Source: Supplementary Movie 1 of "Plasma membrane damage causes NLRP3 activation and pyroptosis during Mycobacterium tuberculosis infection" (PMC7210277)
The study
The authors infect human monocytes and macrophages with Mycobacterium tuberculosis (Mtb) and use live single-cell imaging to study inflammasome activation and how infected cells die.

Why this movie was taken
It is one of three example movies used to show how the fates of single cells were scored in long time-lapse recordings. It is a small single-panel crop centred on one THP-1 macrophage (human monocytic line, differentiated with PMA) infected with Mtb H37Rv; no inhibitor or knockdown is mentioned. Green: ASC-GFP, a tagged inflammasome adaptor protein, showing where ASC is in the cell. Blue: Mtb expressing BFP. Magenta: DRAQ7, a DNA dye in the medium that cannot cross an intact cell membrane, used to assess cell death. The grey background is probably transmitted light (not stated). Confocal time-lapse; the printed clock runs from 0.00 to 75.00 min, 121 frames, about 0.6 min apart if evenly spaced. How clock zero relates to the time of infection is not stated. No scale is given.

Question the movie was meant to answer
What happens over time to the ASC signal, the DRAQ7 signal, the cell's shape and the bacteria in one infected macrophage?

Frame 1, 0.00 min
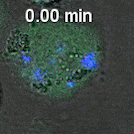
The macrophage is heavily infected but still alive, and its inflammasome machinery has not fired. Mtb lies in several separate clusters, the largest near one edge of the cell and smaller ones across the opposite side and base; fainter patches are probably bacteria out of focus. At this resolution I cannot tell whether they sit in phagosomes, in the cytosol or partly on the surface.

In resting macrophages, ASC is soluble in cytosol and nucleus. Known work shows that when a sensor such as NLRP3 detects damage, for instance potassium loss through a membrane injured by Mtb's ESX-1 system, it nucleates ASC filaments that gather nearly all the cell's ASC into one speck within minutes. The speck activates caspase-1, which matures IL-1β and cleaves gasdermin D; gasdermin pores and later membrane rupture kill the cell by pyroptosis.

Here ASC-GFP is spread diffusely through the cell body, with no dominant speck. The few small round dots among the dark granules look whitish and refractile, so they are probably vesicles or lipid droplets rather than ASC assemblies. No nucleus is stained by DRAQ7, so the plasma membrane still excludes the dye. The movie can now show whether ASC assembles, and whether that precedes membrane failure.

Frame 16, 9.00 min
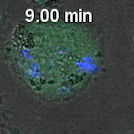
The macrophage is still alive and has not assembled an inflammasome: ASC-GFP stays dispersed through the cell at a steady level, no speck forms, and DRAQ7 stains no nucleus. If Mtb is already injuring membranes, the damage has not yet triggered ASC assembly that can be seen here. The small refractile dots keep a similar loose grouping until about 8.25 min without recruiting the diffuse ASC, which supports reading them as vesicles or droplets; they are less distinct now.

The cell is still remodelling its interior. Mtb has no motility of its own, so the slow shifts of the clusters probably reflect host cytoskeletal transport and cytoplasmic flow. The largest cluster holds nearly the same outline through 8.25 min, then at 9.00 extends toward the cell centre. Its area hardly changes, so this is reorientation, loosening or a small change of depth rather than growth, since Mtb takes roughly a day to divide. The small basal cluster stays compact until 6.75 min, then becomes faint and spread out by 7.50; it more likely left the focal plane than was destroyed within a minute.

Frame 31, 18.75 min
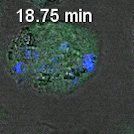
The macrophage remains alive and motile, and its inflammasome is still unassembled. ASC-GFP stays diffuse with no speck, and DRAQ7 still marks no nucleus. Nearly 19 minutes of heavy bacterial load without ASC assembly suggests that load alone is not the immediate trigger; the cell probably has to cross a damage threshold first.

The cell is changing shape: its base draws in while the margin on the side away from the largest Mtb cluster bulges outward, probably through actomyosin-driven spreading and retraction. The base retracts more than the other side gains, so the ASC-filled profile loses a little under a tenth of its area. Bacteria are carried along or change depth. One cluster first travels inward and toward the base until 12.75 min, dims sharply at 13.50, then can be followed faintly the other way to the bulging margin, where it is compact and bright again by 18.00. That path makes it probably the same bacteria, briefly out of focus. The central patch also sharpens, likely by entering focus.

The largest cluster has pulled back into a compact mass along the opposite edge, favouring reorientation over the lasting loosening I considered earlier.

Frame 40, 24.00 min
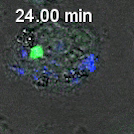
The macrophage has now fired its inflammasome: some sensor, probably NLRP3, has nucleated ASC, which polymerised into a single speck. No speck is present at 21.00 min; a small, still dim one appears at 21.75 at the same place, and by 22.50 it is large and bright. Nucleation and most of the visible growth therefore fit within about 1.5 minutes. This abrupt, all-or-none assembly fits a self-propagating polymer that starts once a threshold is crossed. The speck enlarges a little more to 23.25 while diffuse ASC-GFP fades, as expected if soluble ASC diffuses in and is captured. Depletion lags behind the speck's growth: in the cell body most of the diffuse signal remains at 22.50, and about a third is left at 24.00. Saturation probably exaggerates the speck's size.

The speck sits beside a small Mtb cluster, not the largest one. Local damage there is possible, but specks also often form near the microtubule-organising centre.

DRAQ7 still stains no nucleus, so assembly precedes detectable dye entry. By 24.00 min the granules and internal outlines stand out more sharply and the margin looks less distinct, perhaps early pyroptotic change. Some ASC leakage through gasdermin pores cannot be excluded.

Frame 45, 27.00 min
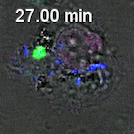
The macrophage is now dying lytically: its plasma membrane has become permeable, and DRAQ7 is reaching the DNA. Staining is at most a trace at 25.50 min, clear across the nucleus by 26.25 and stronger at 27.00, especially on the side away from the speck. Dye entry therefore follows the first small speck by about 4 minutes, an order that fits caspase-1 opening gasdermin D pores. Those pores can admit DRAQ7 themselves, so staining does not prove full rupture.

Swelling begins before clear staining, as in mouse macrophages dying by pyroptosis, where swelling precedes lysis and the nucleus rounds as the membrane fails (PMC6294780). By 24.75 min the nucleus shows a sharp, rounded outline and the cell margin is ballooning, later leaving a thin, pale skirt around the base, probably as ions and water enter and the cortex detaches. The largest Mtb cluster flattens along the nuclear border, probably pushed there passively.

The ASC speck persists, as an insoluble polymer should. The last third of the diffuse ASC disappears between 24.00 and 25.50. Most was therefore lost before any dye could be seen, which favours capture into the speck; the final part fades just as the membrane starts to fail, so leakage may have contributed there.

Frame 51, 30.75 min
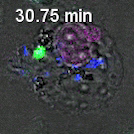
The dying macrophage keeps taking up DRAQ7, and its swollen envelope keeps spreading. Nuclear staining builds gradually over nearly four minutes, as expected when dye enters through a leaky membrane and binds DNA progressively. The pale skirt widens mainly beyond the largest Mtb cluster, keeping a thin outline and containing only sparse vesicles. That fits a fluid-filled membrane balloon partly detached from the cortex, rather than active spreading. Whether it is already torn cannot be told.

The nucleus draws in slightly and resolves into a large round body and a smaller, more strongly stained lobe. The stronger staining I placed away from the speck therefore belongs largely to this lobe, perhaps because its chromatin is denser or better focused. The bright spots inside the main body may be nucleoli.

The ASC speck stays near the same place but is shrinking, its bright footprint about a fifth smaller than at 27.00. ASC's CARD domain is known to condense filaments into a dense speck (PMC4917984), so compaction is possible, though bleaching or loss of loose GFP at its edge would look the same. Mtb keeps its BFP; the largest cluster thickens from a band into a wedge as the nucleus retracts, probably passive rearrangement. Host lysis has not visibly dispersed the bacteria.

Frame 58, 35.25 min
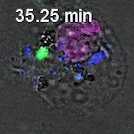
The macrophage is past the decisive step of its death, and dye loading and slow structural collapse now dominate. DRAQ7 keeps accumulating in the nucleus, steadily rather than in a jump, so the membrane stays permeable and DNA binding has not saturated. The small lobe remains the most strongly stained, and by 35.25 min it looks less separate from the main body. The nuclear border facing the base draws back slightly, possibly early shrinkage as contents leak out, though tilting could look the same. The largest Mtb cluster follows this border, supporting passive attachment or crowding.

The fast phase of swelling is over: the balloon gains only a little width. Its outline grows fainter toward the base, and vesicles there change position between frames, probably drifting in dilute fluid without cytoskeletal anchorage. That could mean rupture, but no tear is visible.

The ASC speck persists without dispersing, though its bright footprint continues to draw in, now about a quarter smaller than at 24.00 min. Mtb keeps its BFP, which does not by itself prove bacterial viability.

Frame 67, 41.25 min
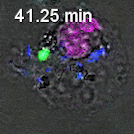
The corpse's nucleus is now condensing while DRAQ7 continues to accumulate. Staining deepens throughout, with the small lobe still strongest, but concentration of the DNA probably now contributes to the brightness alongside dye entry. The border facing the base draws back further, and the stained body pulls away from the side next to the largest Mtb cluster, leaving an unstained granular crescent there. Because this retraction continues while the ASC speck barely moves, it favours true shrinkage over the tilt I considered earlier, though some rotation remains possible. In other pyroptotic macrophages the nucleus rounds and condenses around the time the membrane fails (PMC6294780); here condensation is much slower, and no fragmentation is visible.

The membrane balloon creeps outward by only a few per cent, and its outline becomes patchy and faint, especially by 41.25 min. It may be thinning or torn, or partly out of focus. Vesicles near the base change position between frames yet remain within the former outline, so loose contents are still retained. The ASC speck and BFP-positive Mtb persist; the largest cluster again shifts slightly with the receding nucleus.

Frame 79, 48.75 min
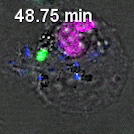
The corpse's chromatin keeps compacting while DRAQ7 staining deepens, over 20 minutes after dye entry began. The stained mass draws further from the side next to the largest Mtb cluster, opening a notch between the small lobe and main body. By 48.75 min a weakly stained rim borders the brighter mass there, perhaps because chromatin is pulling away from the nuclear envelope. The nucleus remains unfragmented.

The membrane balloon has not collapsed: its thin outline is again traceable around much of the corpse and lies slightly further out than before. That makes focus a better explanation for the patchiness I noted earlier, though small tears remain possible.

The largest Mtb cluster loses BFP signal in two steps. It dims by roughly a quarter up to 47.25 min, then loses nearly two-thirds of what is left by 48.00 and is only a faint patch at 48.75. Other main clusters keep their brightness, so general bleaching does not explain it, and no matching bright cluster appears nearby. It may have sunk or tilted out of focus, or its bacteria may have lost BFP locally. A small flickering patch near the base also fades at 48.75, as it did at 43.50 before recovering. The ASC speck persists.

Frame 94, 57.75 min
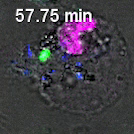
The corpse continues slow, probably passive nuclear condensation, with no new death step visible. The DRAQ7-stained mass becomes narrower and more intense, and the notch facing the largest Mtb cluster deepens, leaving faintly stained material along the former border. This supports chromatin drawing away from a retained nuclear boundary, although the envelope itself is not labelled. The mass remains connected, and no clear stream of stained DNA enters the balloon, unlike an extruded chromatin trap. A very faint, even DRAQ7 haze has nonetheless built up inside the balloon and not outside it, perhaps dye on leaked nucleic acid or on other retained material.

The balloon enlarges only marginally and keeps a largely continuous outline while vesicles change position inside it, some lying near its margin by 57.75 min. Their movement without active cell reshaping fits drift in dilute fluid. The envelope still confines these large bodies, though proteins and ions could pass through much smaller pores; other pyroptotic macrophages likewise release large soluble proteins yet retain their organelles (PMC10611922).

The ASC speck remains stable. The largest Mtb cluster stays dim, so a brief focus fluctuation is less likely; lasting displacement or BFP loss remains possible. Other clusters persist, one flickering in and out of view.

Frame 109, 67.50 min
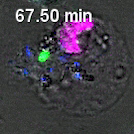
The corpse is approaching a stable state. Nuclear condensation has almost levelled off: the DRAQ7-stained mass keeps its notch and connected lobes and loses less than a tenth of its area, and much of its side-to-side displacement is shared by the speck and the bacteria. Staining still rises slowly, by roughly a tenth, while the brightest part begins to saturate the display, so some DNA or newly exposed sites are still binding dye. Faint stained material still borders the compact chromatin, and the nucleus has not fragmented or spilled a visible DNA stream.

The membrane balloon does not collapse 40 minutes after dye entry; if anything its outline creeps slightly further out. Vesicles near its far margin appear, vanish and change position between frames, with a larger ring there by 67.50 min. Passive drift through fluid and through the focal plane explains this without active trafficking.

The ASC speck persists about 45 minutes after forming, showing that its polymer outlasts cell viability. Several BFP-positive Mtb clusters remain, but the largest stays faint, so displacement or local BFP loss is still unresolved.

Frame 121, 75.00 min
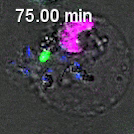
The corpse stays in its end state, with only slow dye loading still under way. DRAQ7 gradually fills the paler, patchy part of the nucleus nearest the ASC speck, and the brightest regions gain a little more, while the nuclear outline and notch hardly change. Some DNA is therefore still taking up dye, although a slight focus change could contribute. The nucleus remains unfragmented, and the balloon keeps its size and rounded outline in this interval; its radius is about a tenth larger than when fast swelling ended. Vesicles near its far margin still shift and drop out of view, as expected from passive drift.

The ASC speck persists over 50 minutes after forming, steady for the last half hour at about two-thirds of its peak footprint. Several BFP-positive Mtb clusters remain with the corpse, but the largest has not regained its brightness, so its fate stays unresolved.

Overall, this macrophage assembled ASC abruptly, then swelled and admitted DRAQ7 within minutes, while nuclear condensation took much longer. That order fits pyroptosis; proving dependence on caspase-1 or gasdermin D would require blocking them.

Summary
In an infected macrophage, a sensor such as NLRP3 can nucleate soluble ASC into one speck. In known pathways this activates caspase-1, which cleaves gasdermin D to open membrane pores. This heavily infected cell kept ASC diffuse and excluded DRAQ7 through 21.00 min while slowly changing shape and carrying Mtb clusters with it. A small speck appeared at 21.75 min and was large by 22.50; diffuse ASC then drained to about a third by 24.00 and was essentially gone by 25.50, which fits threshold-triggered polymerisation and capture. The cell began ballooning by 24.75 min. DRAQ7 clearly reached the nucleus by 26.25, showing that the plasma membrane had become permeable. Fast swelling ended by about 33 min, after which the balloon crept outward by about another tenth in radius. DRAQ7 kept accumulating and the nucleus condensed, mostly before about 58 min, without fragmenting. The speck, the balloon and several Mtb clusters persisted to 75.00 min. Fast signalling therefore committed the cell, and slow, probably passive, changes followed.

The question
The movie clearly answers the order of host events. ASC is diffuse at 0.00 min and forms one lasting speck, first visible at 21.75 and large by 22.50; the 24.00 frame shows it before DRAQ7 entry. The speck's bright footprint later draws in by about a third, mostly before 40 min, by compaction, bleaching or loss. Swelling begins at about 24.75. DRAQ7 is at most a trace at 25.50, clear by 26.25, strong by 48.75 and stronger still at 75.00, while the 35.25 frame shows the ballooned cell. The bacteria are answered only partly: the clusters move with the host, most persist, and the largest dims gradually and then sharply after 47.25, but their viability and compartment are unknown. The sequence fits pyroptosis. In the study's example of non-pyroptotic necrosis, by contrast, diffuse ASC stays visible for hours after DRAQ7 begins to enter and no speck forms. This one cell does not establish the sensor, caspase-1 or gasdermin D dependence, or how typical it is.

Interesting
The balloon stayed rounded, kept its vesicles and even crept outward for nearly 50 minutes after DRAQ7 entry. Other pyroptotic macrophages retain organelles while releasing large soluble proteins (PMC10611922), yet mouse macrophages were reported to contract after lysis (PMC6294780). Small pores may have preceded full rupture, or rupture may never have come. I am confident the outline persisted, but not that it was intact. Dextrans of graded size, LDH release and NINJ1 knockdown would test this.

Chromatin condensed unevenly, withdrawing from the side facing the largest Mtb cluster and leaving a notch with a faintly stained border. It may have detached from a retained envelope there; the cluster's influence is a guess. The retreat is clear, though rotation could contribute. A lamin reporter, z-stacks and uninfected pyroptotic cells would separate these explanations.

The largest Mtb cluster dimmed slowly, lost most of its BFP signal between 47.25 and 48.75 min and never recovered, while others stayed visible. Displacement out of focus is plausible and so is local BFP loss from damaged bacteria; general bleaching is not. Z-stacks, a second bacterial label and a viability reporter would decide.

